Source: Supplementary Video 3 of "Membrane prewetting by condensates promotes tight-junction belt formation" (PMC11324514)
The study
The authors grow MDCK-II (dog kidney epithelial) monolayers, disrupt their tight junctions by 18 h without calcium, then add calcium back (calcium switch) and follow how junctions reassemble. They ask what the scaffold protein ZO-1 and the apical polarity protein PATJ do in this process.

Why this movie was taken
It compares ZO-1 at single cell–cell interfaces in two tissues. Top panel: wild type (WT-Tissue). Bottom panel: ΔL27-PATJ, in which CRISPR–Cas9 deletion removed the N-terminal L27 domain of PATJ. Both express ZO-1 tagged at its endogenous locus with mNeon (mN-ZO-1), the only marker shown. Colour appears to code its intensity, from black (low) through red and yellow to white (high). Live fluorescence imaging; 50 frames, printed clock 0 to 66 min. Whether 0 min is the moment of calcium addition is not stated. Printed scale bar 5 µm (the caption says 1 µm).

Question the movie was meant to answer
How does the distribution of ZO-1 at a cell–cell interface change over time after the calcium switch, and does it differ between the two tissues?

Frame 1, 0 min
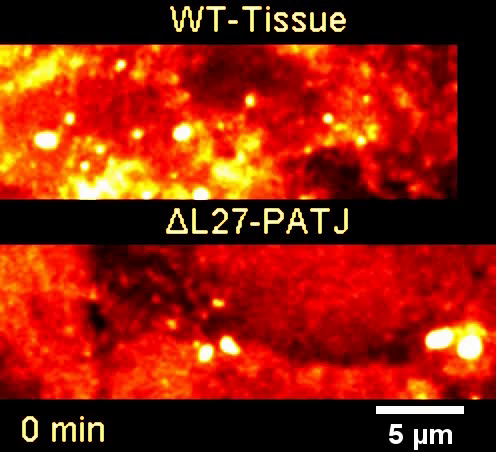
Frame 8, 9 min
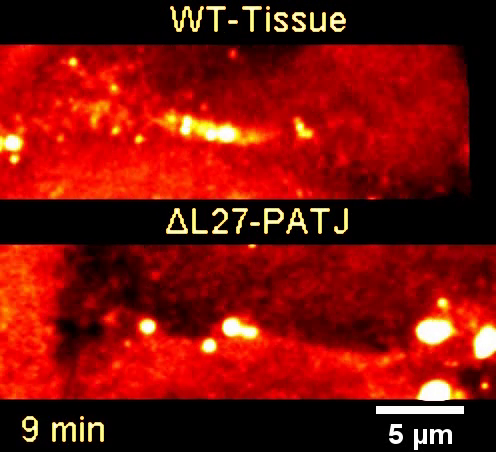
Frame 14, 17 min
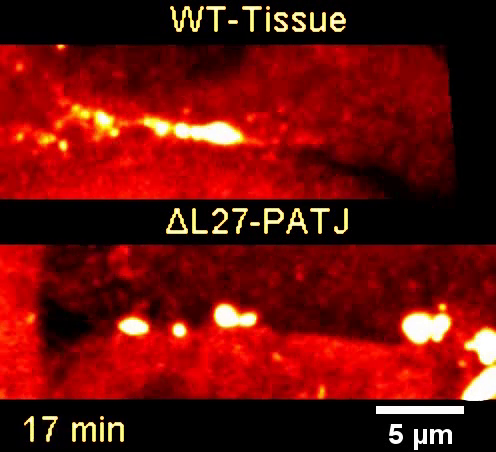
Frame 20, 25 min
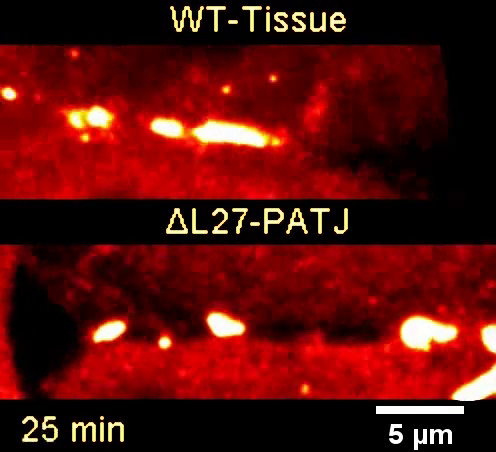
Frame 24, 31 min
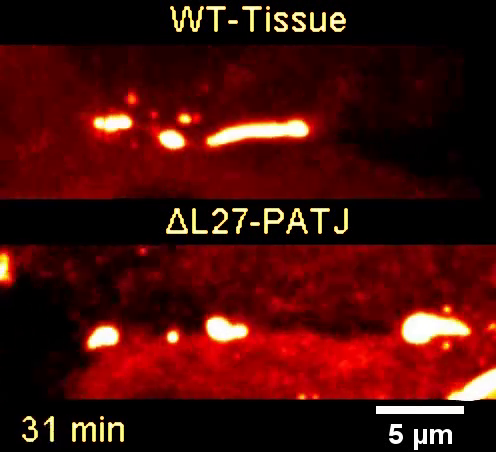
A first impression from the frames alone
The mutant briefly forms a line of ZO-1 that then retracts into a ball. In the close-up a faint streak along the border becomes a streak of roughly 2.5 µm with a bright end at 5 min, shortens at 6 min and is one round spot by 9 min. ZO-1 can therefore occupy an extended stretch of border in ΔL27-PATJ but does not keep it. Inference: L27 may help stabilise a spread state rather than start it, like retraction from a poorly wetted surface. Closely spaced puncta merging, or a filopodium-like fold pulling back, would look similar.

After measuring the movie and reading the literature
Faint ZO-1 streak vanishes into bright spot
On one border of cells with altered PATJ, a faint 3-micrometre streak of the junction protein ZO-1 appeared beside a bright dot that was already there and was gone about three minutes later while the dot grew; the source paper already says that ZO-1 clumps in these cells often shrink after forming.

The tests that would decide this cannot be run here: a membrane marker, faster imaging, and streak lifetimes with PALS1 binding restored. What follows rests on one event on one mutant border.

After calcium is returned, ZO-1 collects into dense clusters on cell borders. Wild-type clusters lengthen into a belt; ΔL27-PATJ clusters stay short. The first reader saw the mutant make a short line and lose it, and proposed that L27 holds ZO-1 in a spread state.

The streak is real. The object measures 0.6 µm at frame 4, 2.8 at frame 5, 1.8 at frame 6 and is a 1.0 µm round spot at frame 7, and stays so over thresholds +200 to +300. Its tail exceeds an empty-border control more than tenfold at frame 5.

The description needs correcting. The bright 'end' was an isolated spot in frames 3-4, before any streak. The streak is dim and patchy, and the spot later lengthens to 2.2 µm. Fitting the saturated spot from its unsaturated pixels, the tail lost 112k units while the spot gained 51k. So gathering into the spot is at best partial; the rest dispersed, left focus, or was a membrane fold. I favour partial coalescence at about even odds. This is inference.

Video 1 holds one clear related case in the mutant: beads join into a 5 µm rod and, two frames later, a ball 2.9 by 2.3 µm, with signal also rising. My automatic search flagged 3-4 distinct mutant events and 32 wild-type events. Viewing them all, most wild-type ones are thresholding breaks in a belt and only about 1-4 resemble compaction. I therefore cannot say whether such events are specific to the mutant, and the reader's refutation condition is not met.

The general point is in the paper: ΔL27-PATJ condensates often shrink after nucleation, with a mutant mean length that rises then falls, individual shrinking traces, frequent fusion and fission, and theory allowing shrinking fronts. Fig. 4a appears to show this border but skips the minutes of the streak. Junctional PATJ, PALS1 and LIN7 are all lost, so nothing can be assigned to L27 alone. The next nearest opened paper, PMC10600057, reports incomplete ZO-1 in ΔL27-rescue cells from stainings.

Verdict: a true, single, two-frame event. Its mechanism and any role of L27 are untested; its broader content, shrinking after nucleation, is already reported.

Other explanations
1. Membrane fold, ruffle or protrusion, or focus change: about 20%. For: dim streak on the rim of the lower cell's brighter cytoplasm, border moves between frames, signal missing afterwards. Against: head grows at the same time.
2. Partial dissolution of a loose tail with independent growth of the head: about 15%, raised because 208k falls to 147k after saturation correction. Against: direction of shortening is toward the head.
3. Retraction of a continuous spread film (dewetting), with PATJ/L27 stabilising spreading: about 12%. For: contiguous at +150 to +300, shortens toward one end; the paper says mutant condensates often shrink; I found few convincing wild-type cases. Against: the streak is dim and patchy, the bright end came first, signal is not conserved, the object lengthens later. Supplementary Note 1 allows negative front velocity, so it is not excluded.
4. Noise, codec or display artefact: about 3%. Against: tail is over ten times the control at frame 5.

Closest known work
PMC11324514 (opened; the source, nearest): same, mutant condensates nucleate, lengthen a little and often shrink, and fusion/fission changes lengths. Differs: slower (tens of minutes) and dense condensates. Left as new: only the detail that a dim patchy streak appears beside an existing spot and vanishes within minutes, n = 1 (plus 1 bead-to-ball merger in Video 1).
PMC10600057 (opened in part): PATJ-knockout MDCK and PATJ∆L27 rescue have disturbed ZO-1, still at tricellular and partly bicellular junctions. Differs: stainings, no extension/retraction dynamics in the passages read.
Other hits in checks were read as titles and openings only; none there mentions ZO-1 streak retraction.

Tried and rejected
1. Window-based length of the wild-type cluster fluctuated (5.1, 4.7, 5.3, 4.4, 4.5, 5.4 µm, frames 5-10), no clean compaction; the same measure finds the mutant shortening (2.95, 2.29, 1.16 µm, frames 5-7) but jumps back to 1.93 at frame 8 and is inflated by background (3.9 at frame 4).
2. Automatic wild-type vs mutant compaction counts: rejected both as a rate comparison and as proof that wild type compacts, after viewing all events. Lower wild-type threshold gave 23 distinct of 1,372 windows, not inspected.
3. Full conservation of signal: tested with a saturation-tolerant fit and not found.
4. At the lowest threshold (+150) background merges give 4.9 µm at frame 4 and 3.9 at frame 8; at the highest (+350) the streak is not joined to the spot.

